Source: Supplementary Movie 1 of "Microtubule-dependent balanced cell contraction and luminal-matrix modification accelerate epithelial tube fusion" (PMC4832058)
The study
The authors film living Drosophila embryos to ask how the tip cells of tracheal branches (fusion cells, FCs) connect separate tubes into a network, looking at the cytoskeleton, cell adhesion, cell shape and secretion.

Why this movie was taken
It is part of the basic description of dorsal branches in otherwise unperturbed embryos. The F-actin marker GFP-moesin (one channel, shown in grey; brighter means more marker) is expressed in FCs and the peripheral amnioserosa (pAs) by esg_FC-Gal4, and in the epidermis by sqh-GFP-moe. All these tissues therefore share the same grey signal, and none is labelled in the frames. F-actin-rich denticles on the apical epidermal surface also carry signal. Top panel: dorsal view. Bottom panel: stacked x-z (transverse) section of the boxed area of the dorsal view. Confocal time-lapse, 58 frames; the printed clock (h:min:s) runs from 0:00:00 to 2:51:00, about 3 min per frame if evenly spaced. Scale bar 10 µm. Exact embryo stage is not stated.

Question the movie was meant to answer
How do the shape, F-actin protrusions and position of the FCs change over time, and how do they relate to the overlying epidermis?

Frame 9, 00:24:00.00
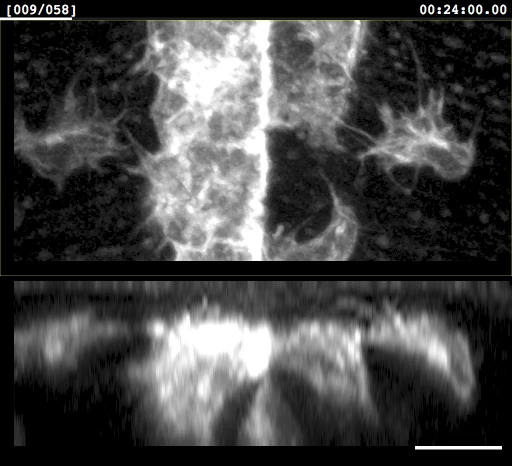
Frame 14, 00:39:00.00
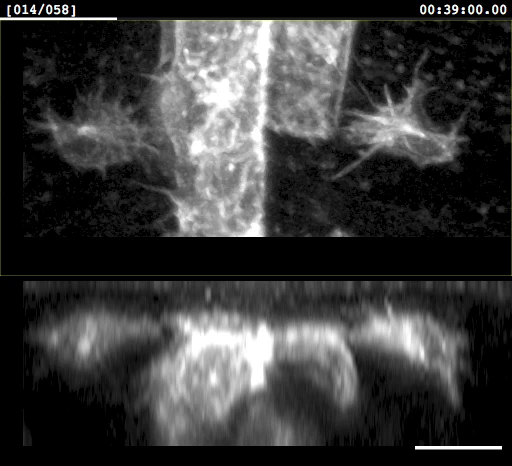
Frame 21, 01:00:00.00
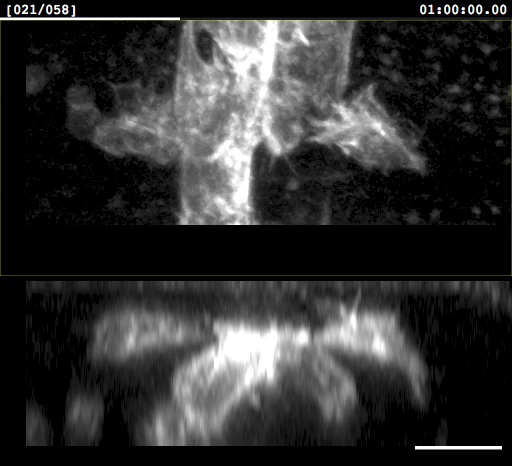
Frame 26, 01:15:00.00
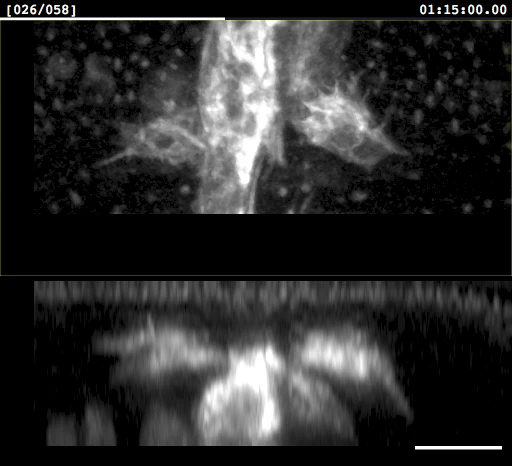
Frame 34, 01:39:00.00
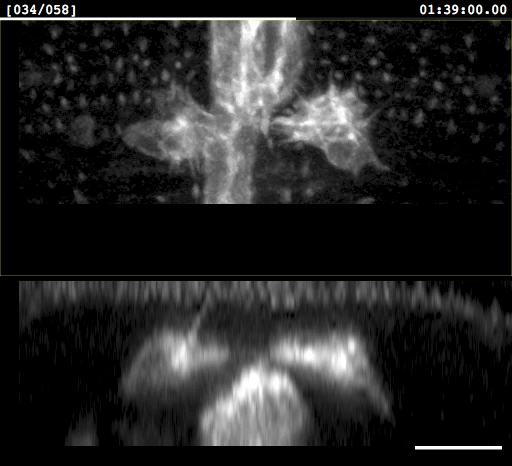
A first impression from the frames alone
Dorsal spikes seem to pass from the pA sheet to the FCs as the pAs sink. Seen: in the first half hour the pA sheet itself carries thin upright spikes toward the epidermis (clear at 0:03, 0:09, 0:27), which the notes do not discuss. These are not evident once the crown sinks, whereas FC spikes go from single, mostly right-sided ones to several on both cells at 1:51-2:18. Inference: the pAs may be tethered to, or probe, the epidermis first, and FCs take over that contact when the pA substrate is lost. It could equally reflect FC spikes becoming visible once the bright sheet is gone, or FC spikes overlying the sheet.

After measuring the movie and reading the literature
Amnioserosa and tracheal tip spikes overlap in time
In one filmed embryo, upright actin spikes rise over the amnioserosa early and over the tracheal tip cells later, but one tip cell already shows them in 14 of the 22 frames before the amnioserosa sinks, so a handover is not supported.

The tests that would settle a handover (separate labels, removing or delaying the amnioserosa, cutting spikes) cannot be run on these files, and the film is one embryo with one pair of fusion cells (FCs). What can be tested is order, and order is against it.

As the epidermis closes, peripheral amnioserosa (pA) and FCs both lie against its inner face. Upright F-actin spikes do stand over the pA: in 7 of 14 early frames above the highest value found in tissue-free columns, and 11 of 14 at a lower cut. In frames 2-4 they root well inside the left sheet edge, while the left FC body is outside it, so pA ownership is likely but unproven in a stacked, single-marker section. A detached dot near x 205 must be left out.

The right FC already has spikes in 14 of the 22 frames before the crown sinks, 9 of 22 at the strict cut. The paper marks vertical filopodia on both FCs at 0:00, and other work puts FCs on the epidermis from early stage 14. The last strict pA spike is in frame 10, at least 12 frames before the crown drops, so pA spikes do not end with sinking either.

Several numbers go the other way. In frames 1-4 the pA passes in 4 of 4 frames and the right FC in 1 of 4. Both pass together in 9 frames at the lower cut but only 2 at the strict one. The left FC goes from 1 of 14 frames to 11 of 13 in frames 35-47, which fits the first reader's sequence for that cell, and injected spikes were not easier to find late (11/14 early, 8/12 late). But the cell also brightens (110 to about 171), only 52% of its early columns could be scored, and the rise also coincides with FC-FC contact.

The pA decline is less firm than the raw counts. The sheet narrows, and per unit width the lower-cut rate is about the same in frames 1-14 and 15-22. Only the absence of strict spikes in 15-27 (0 of 13 frames, about 3 expected) hints at a real loss, since injected spikes were found equally well (10/14 each).

Five other movies offer no test. The nearest paper is the source itself; the pA spikes are what it does not mention in the passages and figures seen. 

Verdict: spikes over the pA and a late FC increase are seen in this embryo; handover, tethering and dependence on pA depth are not supported. The remaining point, brief pA spikes beside FC spikes, is small and needs separate labels.

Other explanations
1) True handover from pA to FC: about 8%. For: pA spikes end and left-FC spikes become regular from frame 26. Against: right FC spikes in 14 of 22 frames before sinking, and pA spikes mostly end long before it.
2) FC or terminal-cell filopodia overlying the sheet: about 30% for some spikes. For: the section is stacked over y; frame 7 hits at x 336 and 361 are near the right FC. Against: in frames 2-4 the strongest root 30-60 px (about 3.5-7 micrometres) inside the left pA edge, with the left FC body outside.
3) Epidermal processes: about 15%. For: shared marker. Against, weakly: in Supplementary Fig. 1a, where only the Gal4 label is used, a faint vertical line stands at the midline above the pA remnant; pA or FC cannot be told.
4) Sheet shrinkage explains the falling pA count: about 60% as the main cause to frame 22 (per-width rate unchanged at cut 20); against, 0 of 13 strict frames in 15-27.
5) Visibility explains the left-FC rise: about 25%. For: brightening and 52% early coverage. Against: equal or better recovery of equal spikes early.
6) Noise or debris: excluded for strict-cut hits outside the dot; true for the dot near x 205.
These overlap and do not sum to one.

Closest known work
Nearest: PMC4832058 (source, opened). Same: vertical F-actin filopodia from FCs into the epidermis, from 0:00. Left as new: upright spikes over the pA, in 7 of 14 early frames at the strict cut, and the late rise in FC spike number.
PMC13260368 (opened, passages): tracheal trunk cells send stable, tensile protrusions toward matrix under the epidermis. Same kind of tether; other cells, no amnioserosa spikes in the passages found.
PMC5117212 (opened, passages): FCs directly contact the epidermis from early stage 14. Argues that contact precedes pA loss; no spike time course in the passages found.
PMC9574642 (opened, passages): review; peripheral amnioserosa has an enlarged contact zone with dorsal-most epidermis and its remnants are internalised. No spikes in the passages found.
PMC5339884, PMC9148979: search abstracts only.

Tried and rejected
Ridge cut 9: hits in every tissue, equal to the tissue-free 95th percentile. FC spike number against local gap: right FC rho -0.09, p 0.54, no relation. Matching the dot near x 205 to dorsal-view dots: inconsistent, identity unknown. Crown depth as a regressor: crosses to FC signal by frame 43 and is broken by reframing. First scaled-spike test returned nothing; smaller rerun is a check. My first draft called the pA decline probably real; dividing by sheet width weakened this. Other movies: wrong markers or no section.

